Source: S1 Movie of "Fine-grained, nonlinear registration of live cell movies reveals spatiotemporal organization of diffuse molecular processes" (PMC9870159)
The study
The authors develop software that warps every frame of a live cell movie onto one reference frame, here the middle frame, so that signals can be followed at fixed places in a cell that moves and changes shape. The warp is calculated from one marker (the location fiducial) and applied to another (the signal of interest).

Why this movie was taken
It is an example of the method. One human U2OS osteosarcoma cell on fibronectin-coated glass, treated with 25 µM blebbistatin (a myosin II inhibitor) from before imaging, is filmed by spinning-disk confocal. Top row: Halo-CAAX, a membrane marker and the location fiducial. Bottom row: mNeonGreen-actin, the signal of interest. Left: original movie. Right: the same frames after remapping. The cell also carries SNAP-tagged profilin, not shown. Acquired at 5 s per frame; whether this file keeps every acquired frame is unsure. No clock is printed. Scale bar 10 µm.

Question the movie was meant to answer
How do the cell's outline and actin change over time, and how do the original and remapped versions compare?

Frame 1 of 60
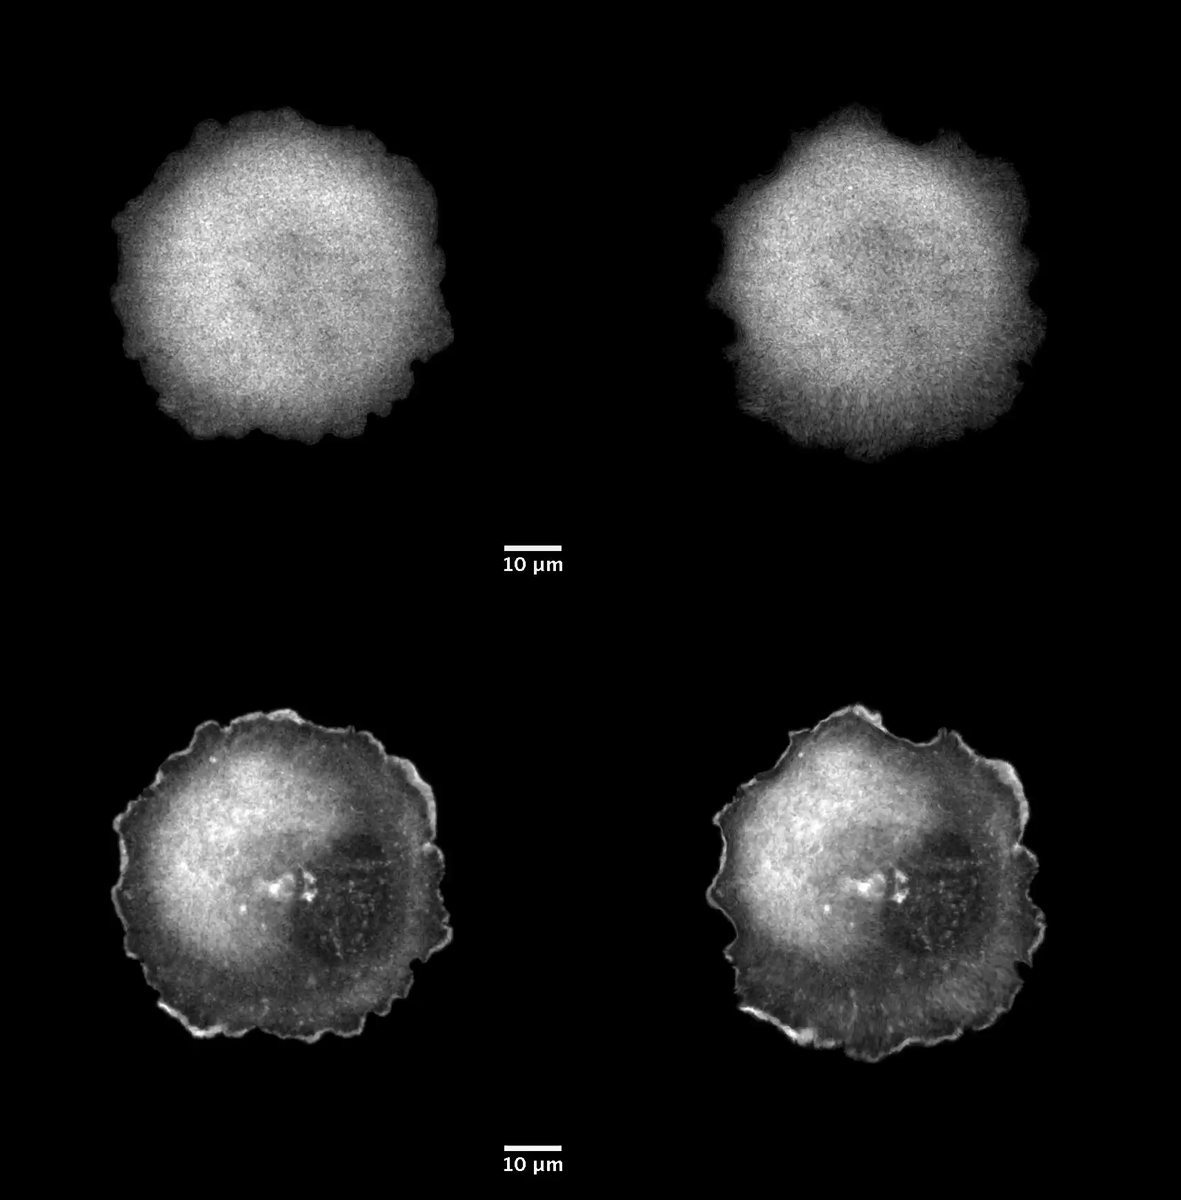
This U2OS cell has spread into a broad disc nearly 60 µm across, with no obvious front or rear. At such an edge, Arp2/3 and other nucleators build branched actin whose polymerization pushes the membrane outward, while membrane tension and, normally, myosin II contractility oppose it. Profilin delivers actin monomers to growing filament ends. With blebbistatin suppressing myosin II, edge motion should depend mostly on assembly and disassembly, and the absence of thick stress fibres fits that low contractility.

mNeonGreen-actin lines almost the whole scalloped margin, but it forms wider, brighter bands in a few separate sectors. These are probably the active lamellipodia, though one frame cannot show whether they are advancing. The label reports monomers and filaments alike, so the bright diffuse crescent inside is probably thicker cytoplasm rich in soluble actin. The darker oval beside it is probably the nucleus, with small actin puncta over or under it and brighter actin clusters at its border. Halo-CAAX covers the cell and defines its outline.

The movie asks where the edge moves and how actin accompanies it. In the remapped copy the cell already wears its mid-movie outline, with a peak, deeper notches and an extended margin opposite the peak. Those differences are imposed by the warp, but they imply that the real edge will remodel unevenly.

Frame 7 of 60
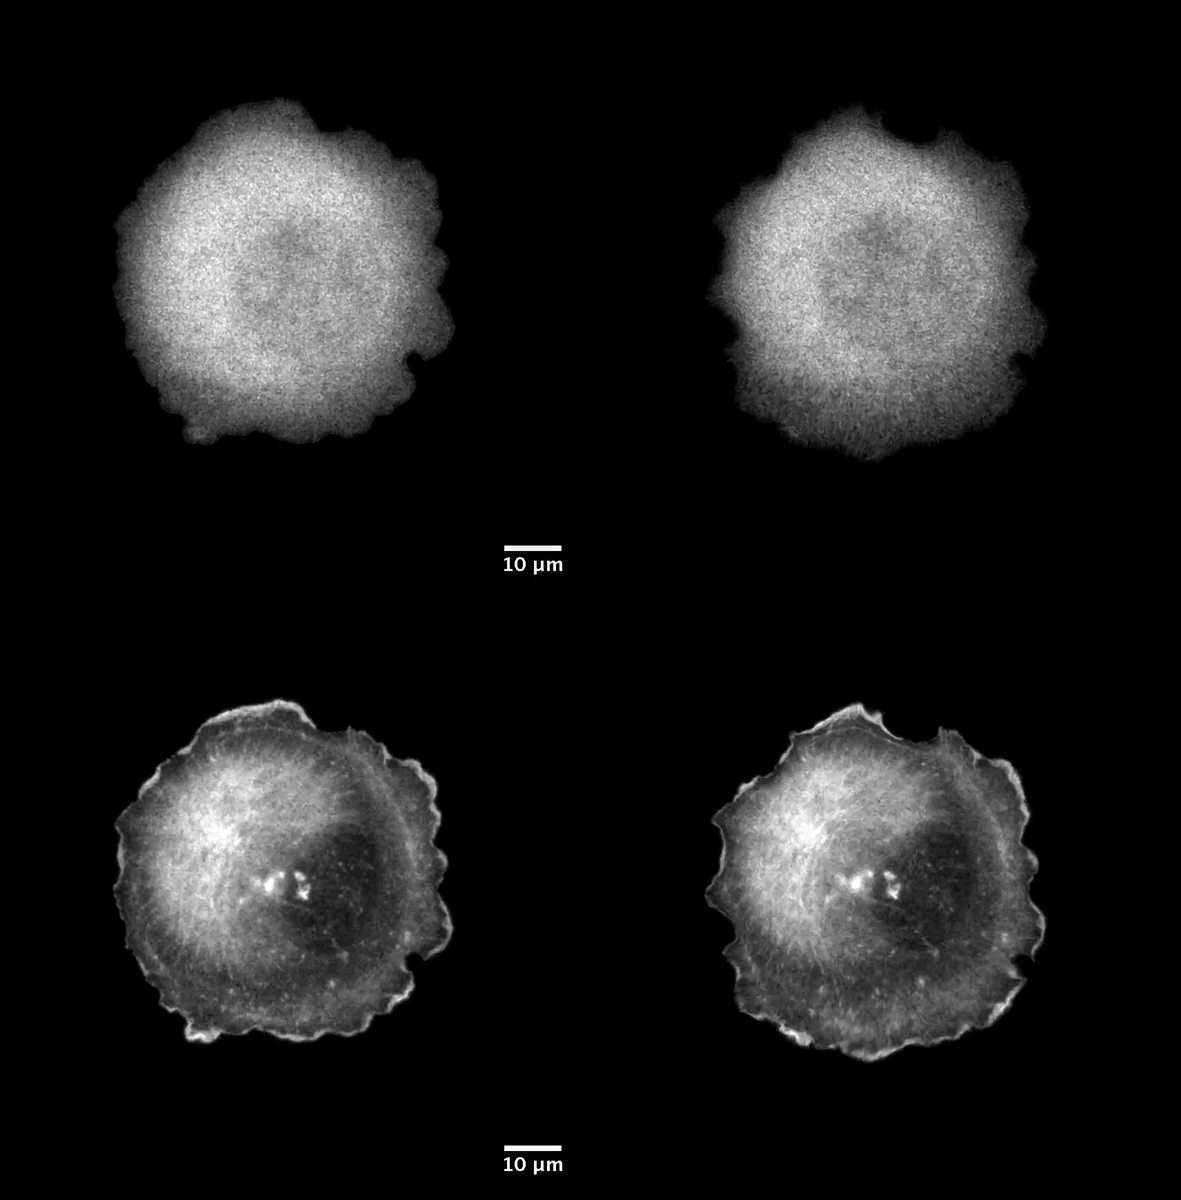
The cell is remodelling its edge sector by sector. The lamellipodium at the top has advanced about 2 µm and broadened, with dense mNeonGreen-actin along its front and a thin actin arc behind it, roughly 2 µm inside the former margin. This fits sustained branched assembly pushing the membrane, with older network being reorganized at the rear. The actin-rich upper-right margin also gains about 1 µm, but the stretch between the two draws back slightly, so a notch deepens there. At the lower left, the bright band has shrunk to a compact knob as the edge beside it drew in. Halo-CAAX is raised there too, so the membrane is probably folded.

Fine radial filaments now show within the bright crescent, so it is not just soluble actin as I suggested, and a curved actin band flanks the nucleus. The puncta over the nucleus fade at the same time, so a focus shift may contribute.

In the remapped copy, the lower-left actin shrinks along a nearly fixed outline, so that loss is a real redistribution, not simply edge movement. The lower-right notch is still open in that copy, so the warp does not hold every stretch of the edge.

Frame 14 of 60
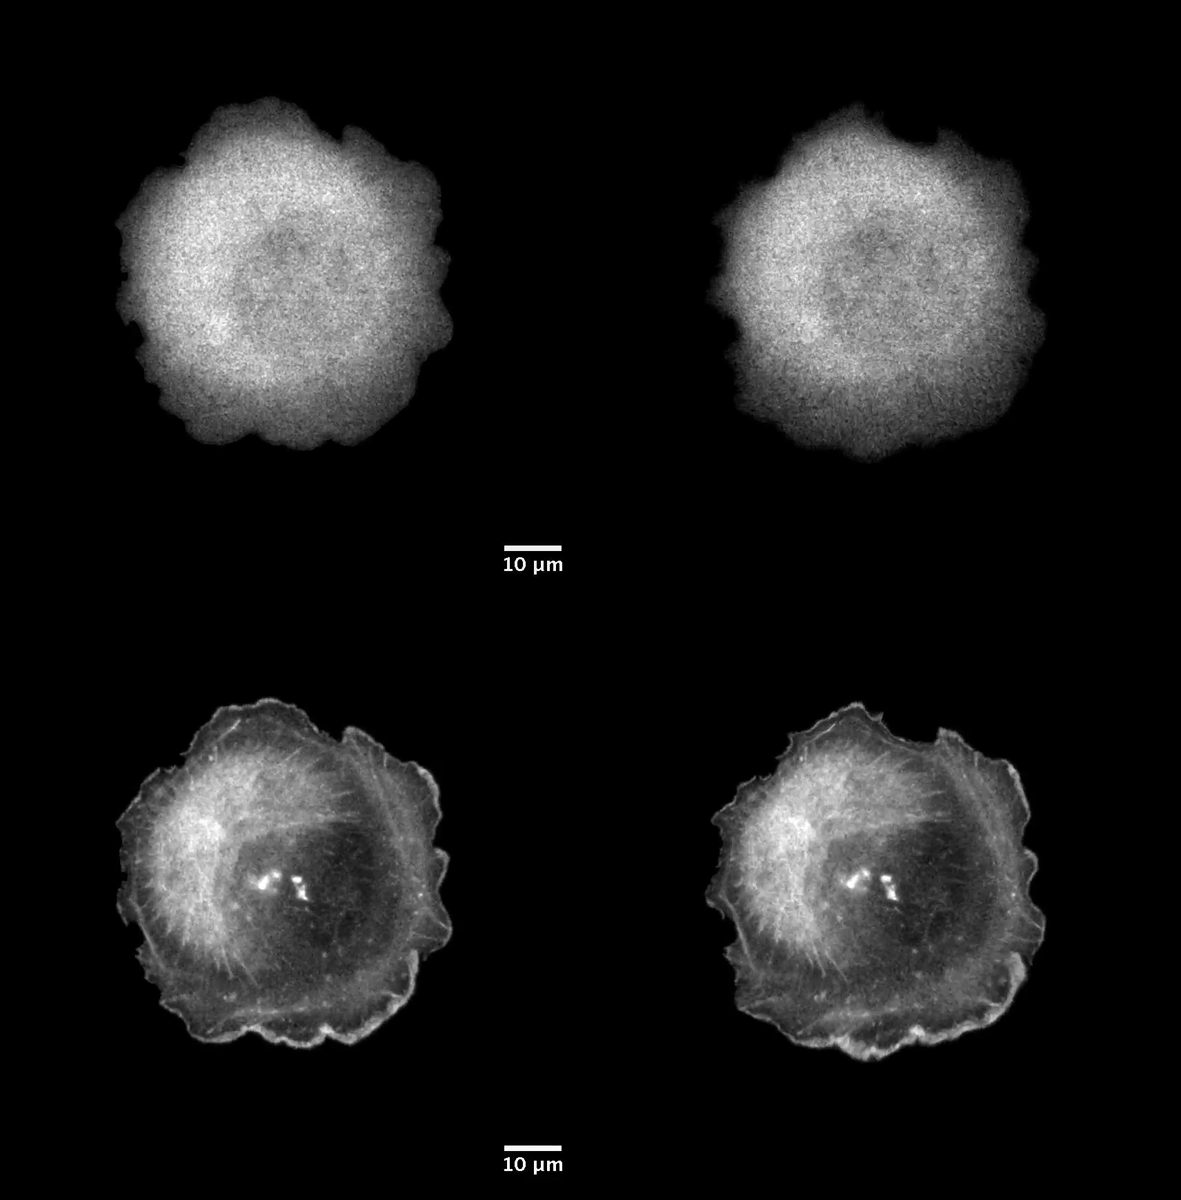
The cell has shifted its strongest protrusive activity from the top to the bottom and lower right. The top lamellipodium has stopped advancing: its dense mNeonGreen-actin band thins to a line while its outline stays roughly in place, so assembly there probably now only balances disassembly and membrane tension. Meanwhile the margin below the lower-right notch pushes outward, largely filling that notch behind a broad actin band. Just inside the bottom edge, an actin arc has moved about 1 to 1.5 µm inward while the edge itself moved out about 1 µm. The opposite motions point to retrograde flow, not to a network simply left behind; in 3T3 lamellipodia, rearward movement driven by actin turnover slows only slightly under blebbistatin (PMC5299216). The lower-left knob flattens into a thin margin, consistent with a transient fold. The left and upper-left margins draw in by up to 2 to 3 µm and notch despite myosin II inhibition, so local loss of assembly and membrane tension may suffice.

In the remapped copy, actin falls at the top and rises at the lower right along a nearly fixed outline, supporting a real redistribution.

Radial bundles and the nuclear border sharpen while a perinuclear Halo-CAAX patch appears; a focus shift could contribute.

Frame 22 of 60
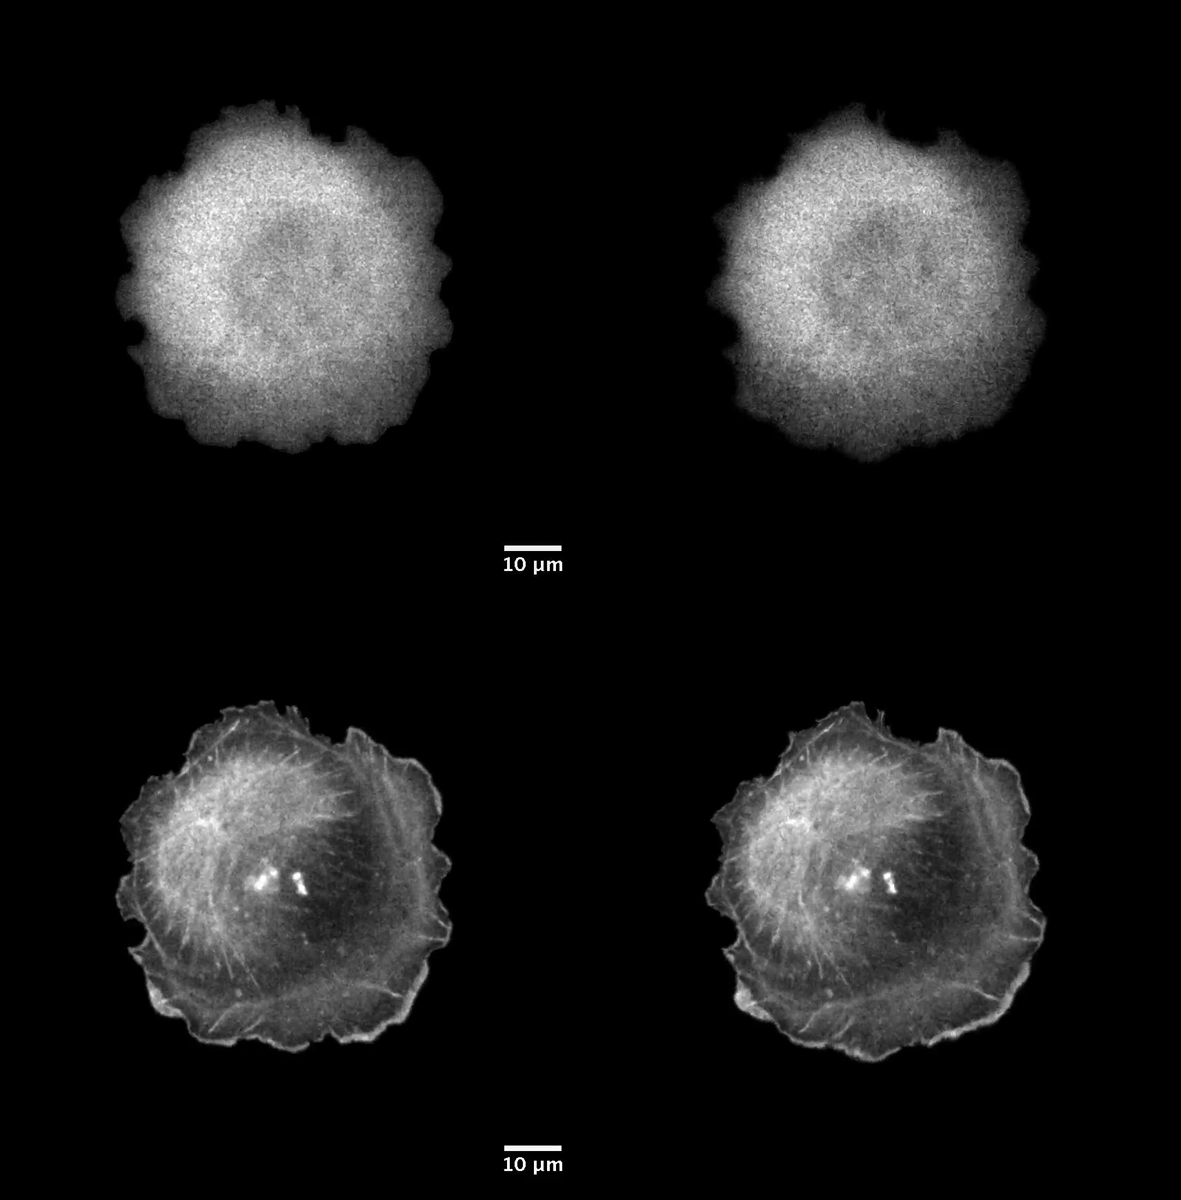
The cell keeps protruding at its lower right and restarts the lower-left margin. The lower right moves out by up to about 2 µm behind a dense mNeonGreen-actin band, fills more of its notch and gains the most area of any sector. Along the bottom, actin first broadens as the scallops there fill out, then thins as that edge stalls. The lower-left margin then advances about 2 µm behind a new actin-rich band, while the left margin just above it stays deeply notched. Halo-CAAX shows no obvious matching rise, which favours new branched assembly over another fold. The quieted sectors may release monomers for this one, though that is a guess.

The top lamellipodium keeps declining: its smooth front pulls back unevenly and leaves short spikes, probably bundled filaments outlasting the branched network between them. The arc inside the bottom edge flows another 1 to 3 µm inward and becomes fainter over much of its length, while short rods appear between it and the margin. The network behind the front is therefore still moving rearward with myosin II inhibited.

In the remapped copy, actin rises at the lower left and falls along the bottom on a fixed outline, again supporting redistribution. The diffuse crescent dims around its radial filaments, but focus could contribute.

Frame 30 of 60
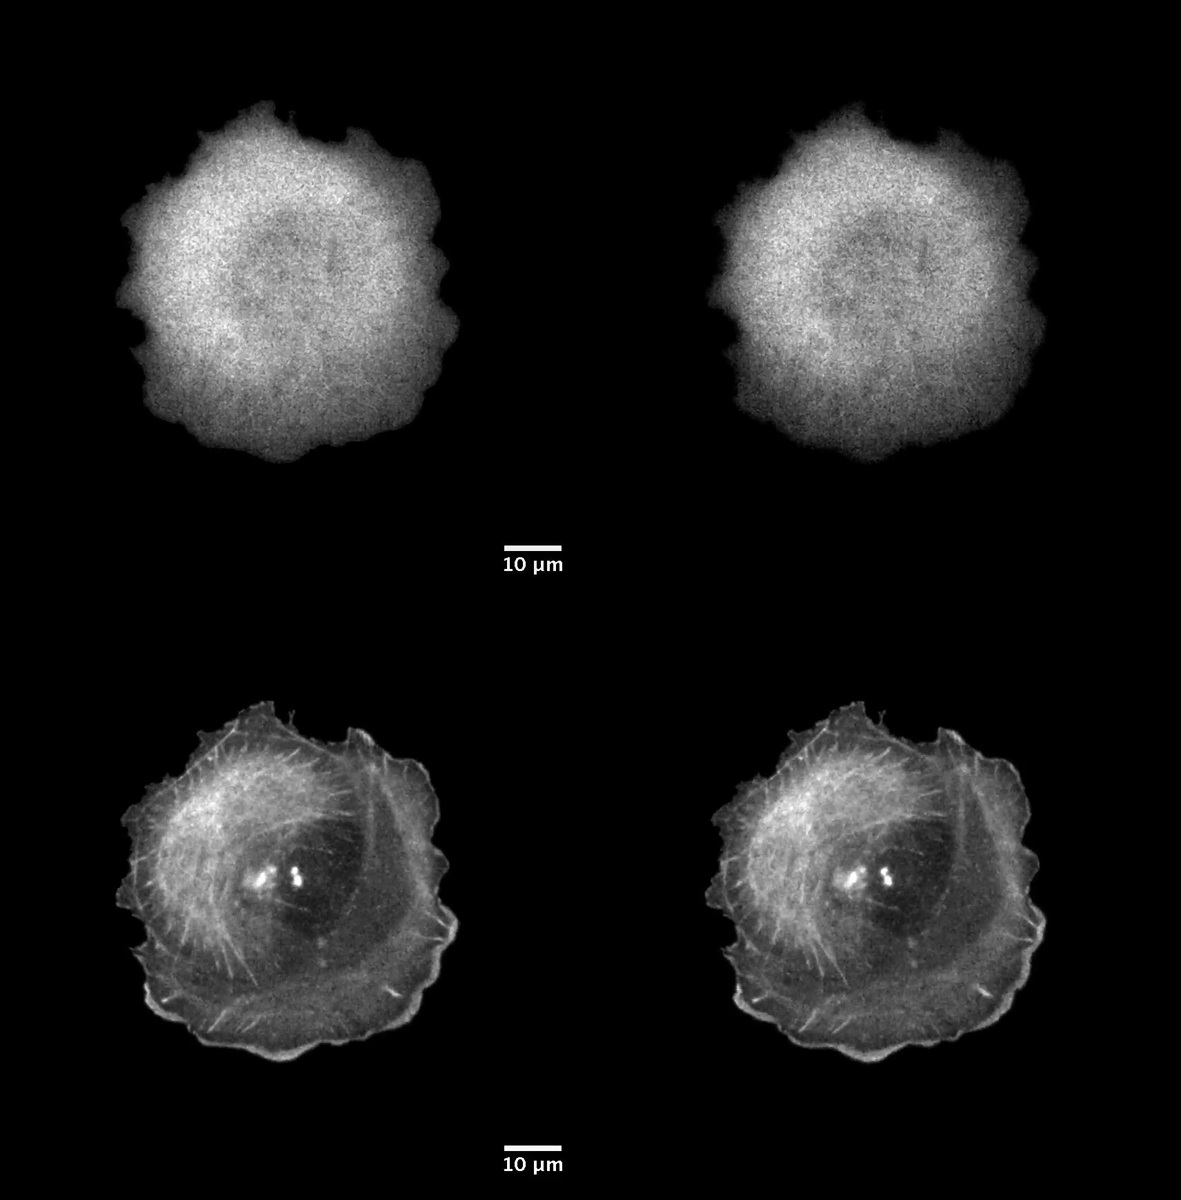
The cell restarts protrusion along the bottom, so the stall I noted there was only a pause. A broad mNeonGreen-actin band rebuilds, closes the notches between scallops and carries the margin out a little over 2 µm as one smooth convex front, as renewed branched assembly would. The lower-right corner advances just as far behind a brighter rim, and the lower-left knob spreads into a longer, thinner band. At the top, the margin erodes on both sides, leaving a narrow peak with an isolated spike.

Inside, the band beside the nucleus separates into two: one strand sweeps about 4 to 5 µm inward to skirt the dark nuclear region, while the other stays nearer the right margin. The strand's position changes steadily from frame to frame, which favours real inward flow over a focus shift; residual contractility could add to polymerization-driven flow. The arc inside the bottom edge also continues inward, by roughly 1 to 2 µm, but dims to the faint inner border of the growing protrusion. The short rods outside it stay where they were, so they are not simply carried along with it.

Original and remapped outlines now nearly coincide because this is at or near the reference frame; the actin bands match without appreciable warping.

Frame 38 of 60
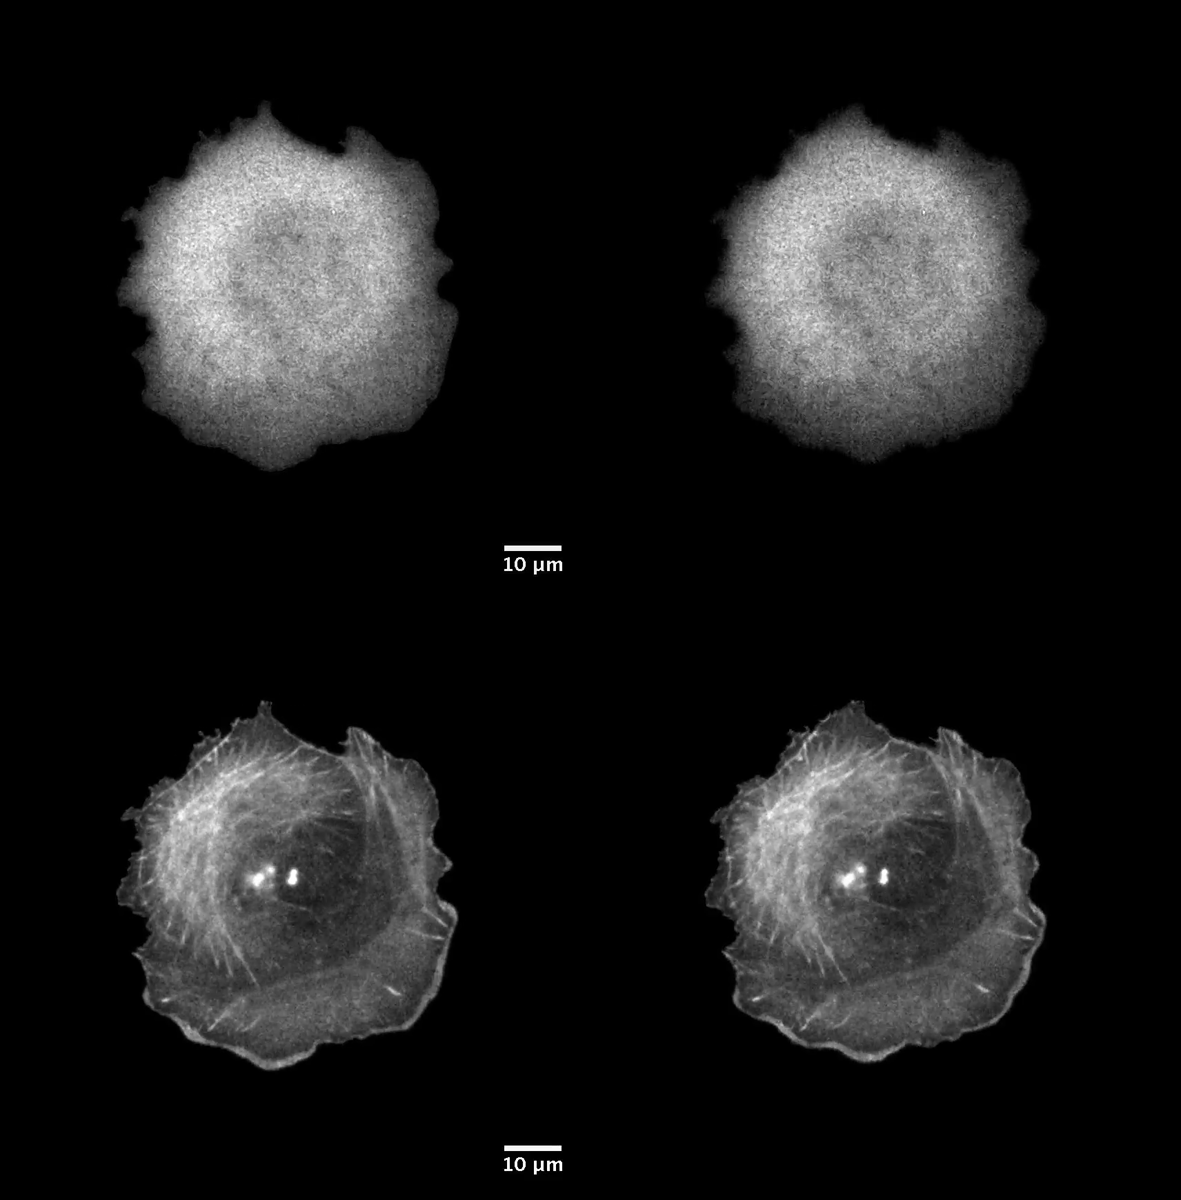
The cell keeps its advance along the bottom and lower right while the opposite side loses ground. The bottom bulge moves out a further 1.5 to 2 µm behind a dense mNeonGreen-actin rim, and the lower-right scallops gain about as much as they merge into one smooth front, so assembly there probably still outpaces membrane tension and disassembly. Short actin rods behind this front stay nearly fixed as the edge advances, which suggests anchorage to the glass, probably at adhesions. They are therefore more likely anchored bundles than leftovers of the arc, whose inward drift now slows.

At the top, the isolated spike disappears and the peak sharpens. The margin beside it draws in to a concave edge lined by actin, as unsupported membrane under tension between two attached points would. Actin strands also fan from the right shoulder, while the strand skirting the nucleus drifts about another 1 µm inward and then fades; this could be disassembly or focus.

The remapped copy pulls the new bottom bulge back to the reference outline, yet retains the fixed rods and the actin-rich rim.

